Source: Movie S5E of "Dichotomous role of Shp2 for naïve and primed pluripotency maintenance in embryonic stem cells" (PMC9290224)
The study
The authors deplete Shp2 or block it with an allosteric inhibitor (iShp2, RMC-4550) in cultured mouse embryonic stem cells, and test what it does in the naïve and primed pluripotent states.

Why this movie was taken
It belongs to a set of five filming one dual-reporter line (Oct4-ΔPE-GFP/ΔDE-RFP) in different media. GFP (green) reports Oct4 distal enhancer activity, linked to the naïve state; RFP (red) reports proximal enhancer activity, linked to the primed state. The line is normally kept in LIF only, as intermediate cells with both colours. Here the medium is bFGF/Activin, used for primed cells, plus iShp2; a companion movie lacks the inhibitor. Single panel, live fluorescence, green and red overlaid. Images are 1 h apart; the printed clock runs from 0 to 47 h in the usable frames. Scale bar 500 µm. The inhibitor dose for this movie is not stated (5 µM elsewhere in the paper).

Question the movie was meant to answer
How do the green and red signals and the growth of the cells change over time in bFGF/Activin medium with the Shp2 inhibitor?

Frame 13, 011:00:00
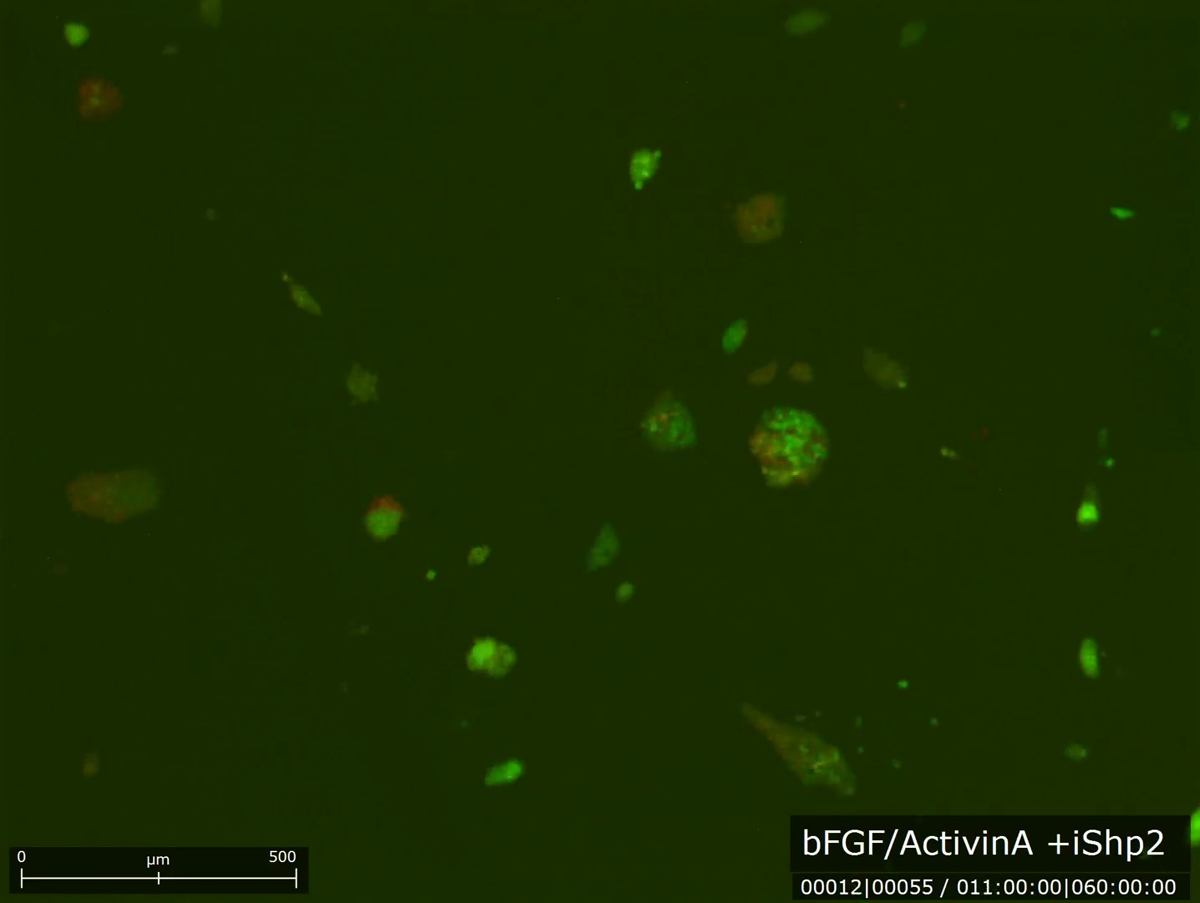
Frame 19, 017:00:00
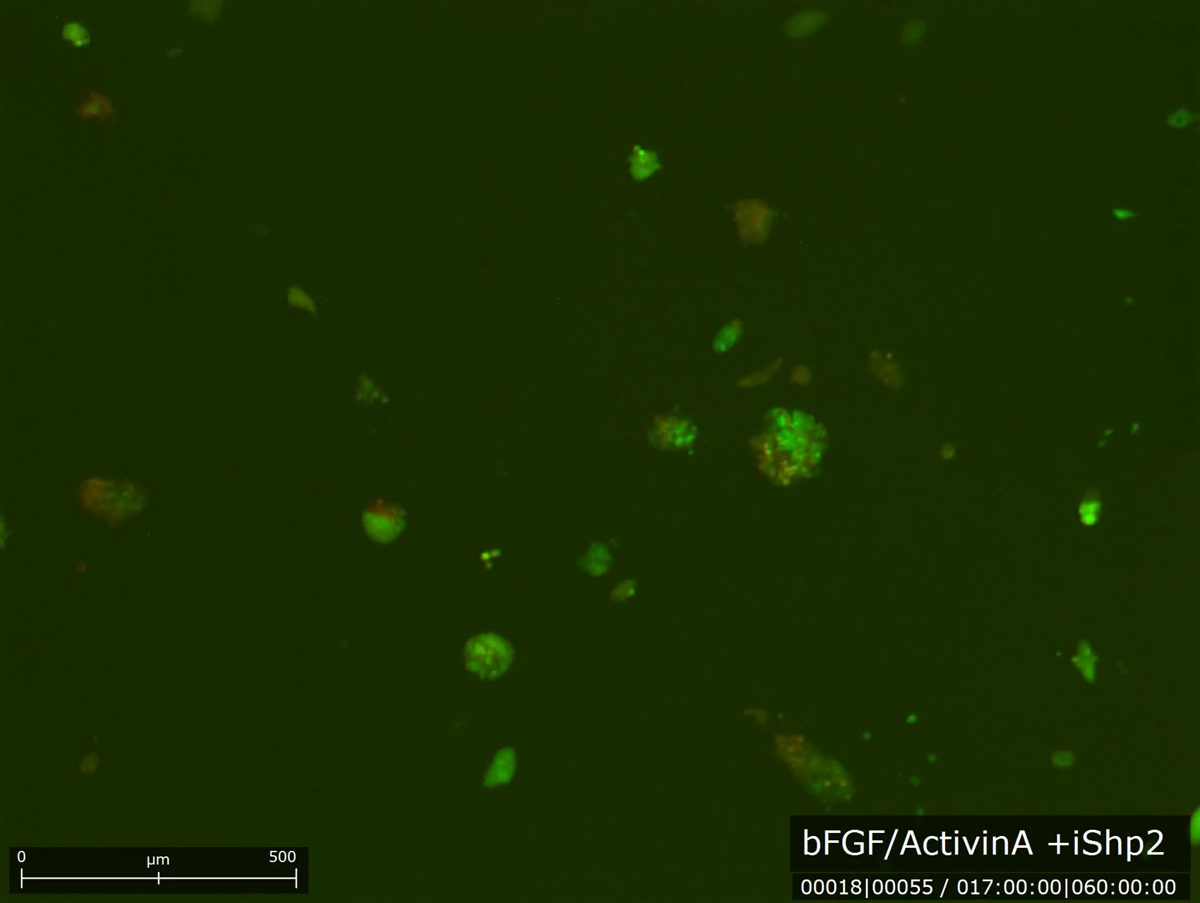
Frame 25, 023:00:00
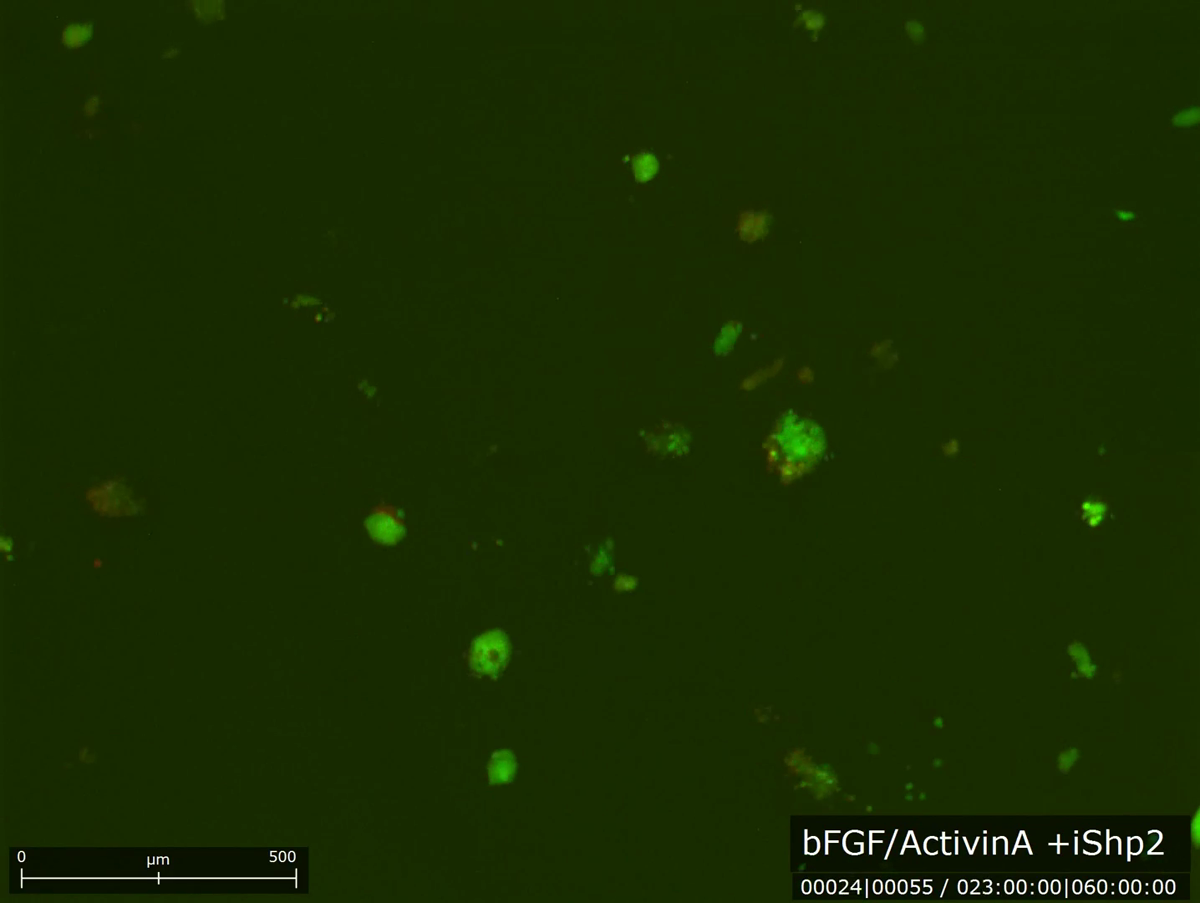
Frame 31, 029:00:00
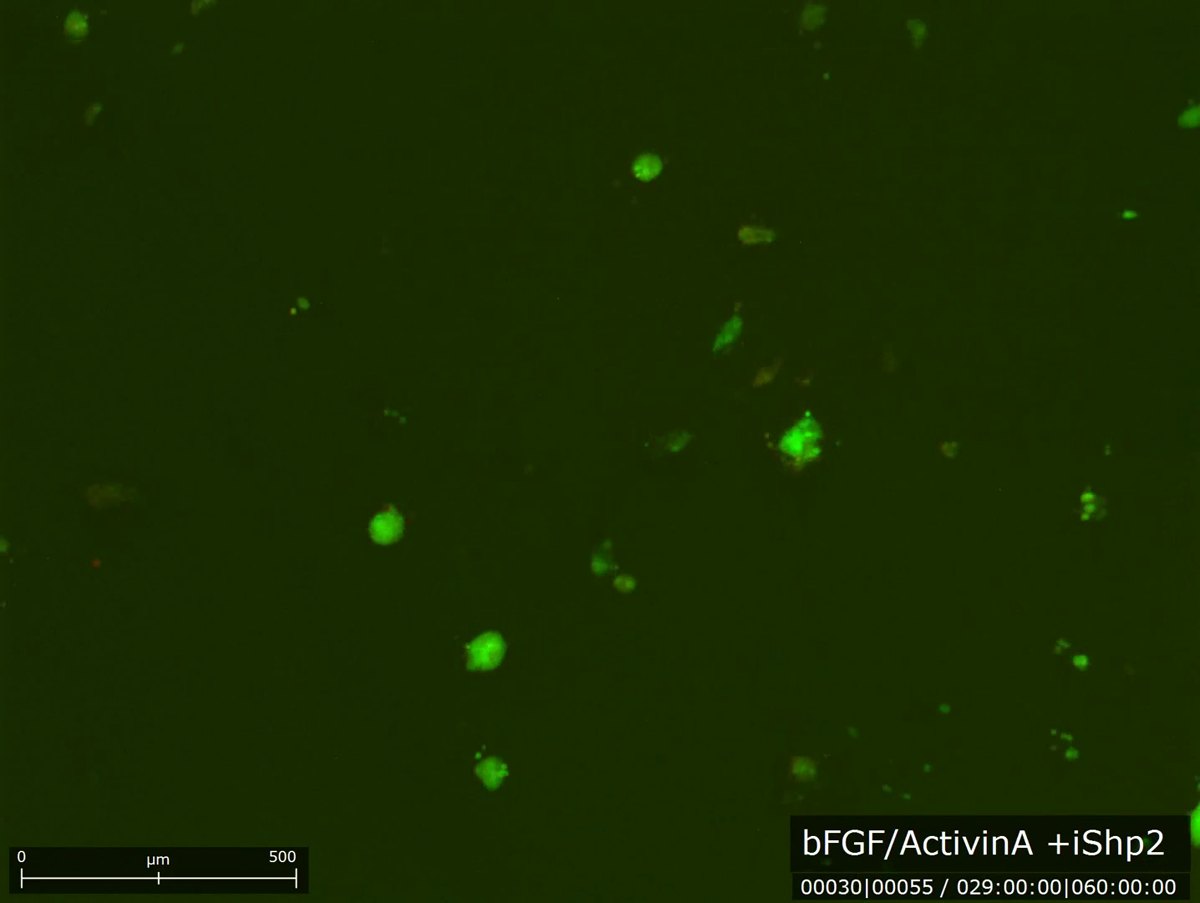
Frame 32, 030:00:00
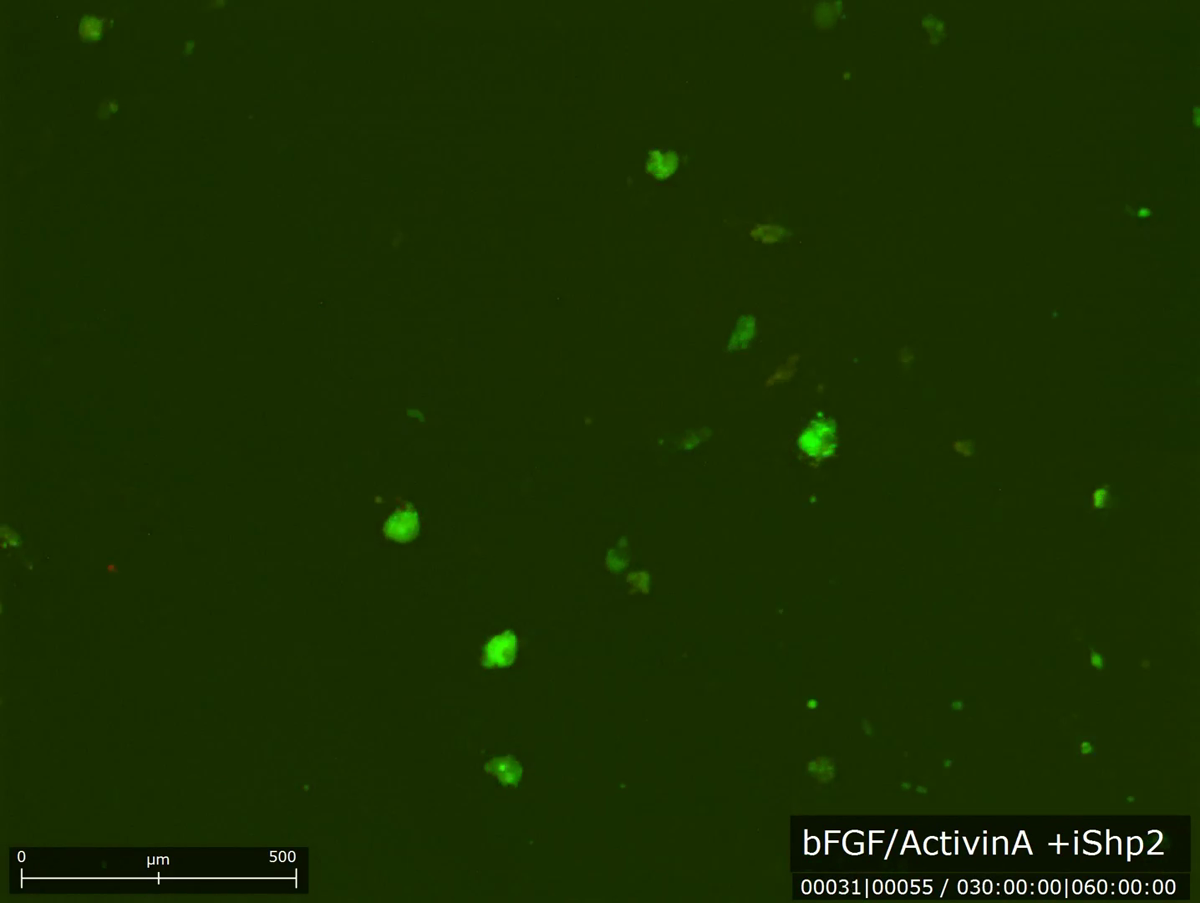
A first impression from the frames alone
A colony starting with both reporters becomes strongly GFP-dominated without growing in footprint. Seen: the colony changes from a mixed signal to bright GFP and stays cohesive. Earlier measurements give nearly three times the starting summed GFP, about half the RFP and an unchanged footprint. Compaction alone cannot add summed signal. By inference, cells in primed-state medium may return toward distal-enhancer use when the FGF branch is weakened; layered growth of GFP-rich cells plus loss of RFP-containing cells is the main alternative. A comparable inhibitor-free colony also gains GFP, so the RFP loss is the part more specific to the inhibitor.

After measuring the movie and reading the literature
Two surviving stem-cell colonies turn green, lose red
With an Shp2 inhibitor in medium meant for a later stem-cell state, 2 of 10 trackable colonies grew brighter in the early-state green reporter while losing the red one; the green gain also happens without the drug, and the paper already plots the selective red loss for the whole culture.

What could not be tested comes first. These files hold no cell counts, depth, naive markers, ERK readout or washout, so reporter per cell and mechanism are untested. Against the direct control, the joint pattern (2 of 10 colonies versus 0 of 16) is too rare to separate by count (p 0.14), and GFP gain is no more frequent with the drug (3 of 10 versus 4 of 16).

The observation itself is real. The colony starts with both reporters and ends strongly green. Summed GFP rises 2.7-fold over 47 h. RFP climbs to a peak at frame 12 and falls to about 0.44 of its start, or about 0.3 after removing estimated green leakage. The footprint ends at 0.94 of its start, but it first swells and then compacts. A view shift and brighter background between 29 and 30 h come after most of the change.

The colony is an exception. Across the field, thresholded GFP and RFP both fall, RFP far more. Half of the 20 starting colonies could not be followed to the end, and only one other of the ten followed behaved like it.

The companion movies separate the two colours. Without inhibitor in the same medium, a bright colony gains 3.6-fold GFP while its RFP rises 1.6-fold, so the green gain needs no drug. Red loss does differ: 8 of 10 colonies with inhibitor against 2 of 16 without, and 3 of 5 against 0 of 12 among colonies that kept most of their area. These are single fields and descriptive tests.

The likeliest account, inferred, is that proximal-enhancer output drops, old tdTomato is lost with a half-time near 20-24 h, and the surviving colony slowly thickens while GFP-positive. A GFP doubling time near 33 h requires no rise per cell. Red fades across the colony, and red objects seen around it add up to at most about a quarter of the loss. That mildly disfavours expulsion of red cells, yet dying cells could drift away between hourly frames. 'Return toward naive' overstates the case, since the line began intermediate; ERK inhibition of EpiSCs can also lead to Oct4 loss and neural fate.

The source already makes the main point: text and Fig. 5K report RFP loss rather than GFP loss with iShp2 in this medium, to about 30 h, and Fig. 3 shows Shp2 knockdown impairing growth and pErk there. Fig. S4 was unavailable. What remains is colony-level detail on two survivors, of low novelty.

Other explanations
1. Selection inside the colony: RFP-rich cells die or leave, GFP-rich cells multiply in layers (about 30%). For: field RFP falls 7.6x with many colonies fragmenting; specks appear at frames 21-34; ring RFP up to 1.3k at frame 27. Against: diffuse loss, visible shed red at most about a quarter of the loss, and the drug-free bright colony shows a similar ring total (5.2k). Dying cells can drift off or quench within an hour, so not excluded.
2. True rise of distal-enhancer output per cell, as an added contribution (about 15%, overlaps with the above). For: GFP sum rises with little footprint change. Against: the drug-free colony rises 3.6x, field GFP falls, 3 of 10 vs 4 of 16.
3. Artefact as the whole explanation (under 10%): compaction cannot raise a sum; jump comes after most of the trend; clipping hides GFP; leakage makes true RFP loss larger; bleaching opposed by rising RFP in two movies. Display gamma and exposure are unknown, so folds are approximate.
4. Differentiation with overall Oct4 shut-down (under 10% for this colony): GFP stays high. It may apply to the dimming colonies.

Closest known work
Nearest: PMC9290224 (source, opened): same cells, drug, medium and movie; already reports selective RFP loss with little GFP change. Left as new: only colony-level traces (2 of 10 bright survivors) and hours 30-47.
PMC2655646 (opened): Shp2-null mouse ESCs show blunted bFGF/LIF/BMP4 Erk, higher Stat3, retained Oct4/Nanog on differentiation; same direction, no enhancer reporters or such live imaging.
PMC8375391 (opened): Oct4-delta-PE-GFP primed-type lines become GFP+ after switch to CHIR+LIF or 2i/LIF, while EpiSCs moved straight there differentiate or die; similar reporter, different media, real conversion tests.
PMC5756365 (opened): Mek inhibition of EpiSCs lowers Oct4 and Nanog and favours neural fate; a warning against equating ERK loss with naive return.
PMC3012723 (opened): ES-like iPS lines in FGF medium use the distal enhancer, so naive-like colonies in FGF are not new; it describes Bao et al. (original not opened).

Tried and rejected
First tracking script gave no output; rewritten. Automatic tracking is approximate: one colony has RFP 14.7x from a near-zero start, counting it as a GFP gainer is doubtful. Fine-scale red/green correlation was positive (0.2-0.8) but compressed video mixes fine detail between channels, so it is not used against a mosaic. Frame-32 jump as cause rejected. The shed-red test cannot see cells that drift away between hourly frames. Fisher tests were run after seeing the data with chosen cut-offs and are descriptive. Pooling three inhibitor movies (11 of 40 vs 0 of 33, p 0.0007) mixes media and drugs, so it is not evidence for Shp2 alone. Searches returned no other Shp2-inhibitor study with this dual reporter.

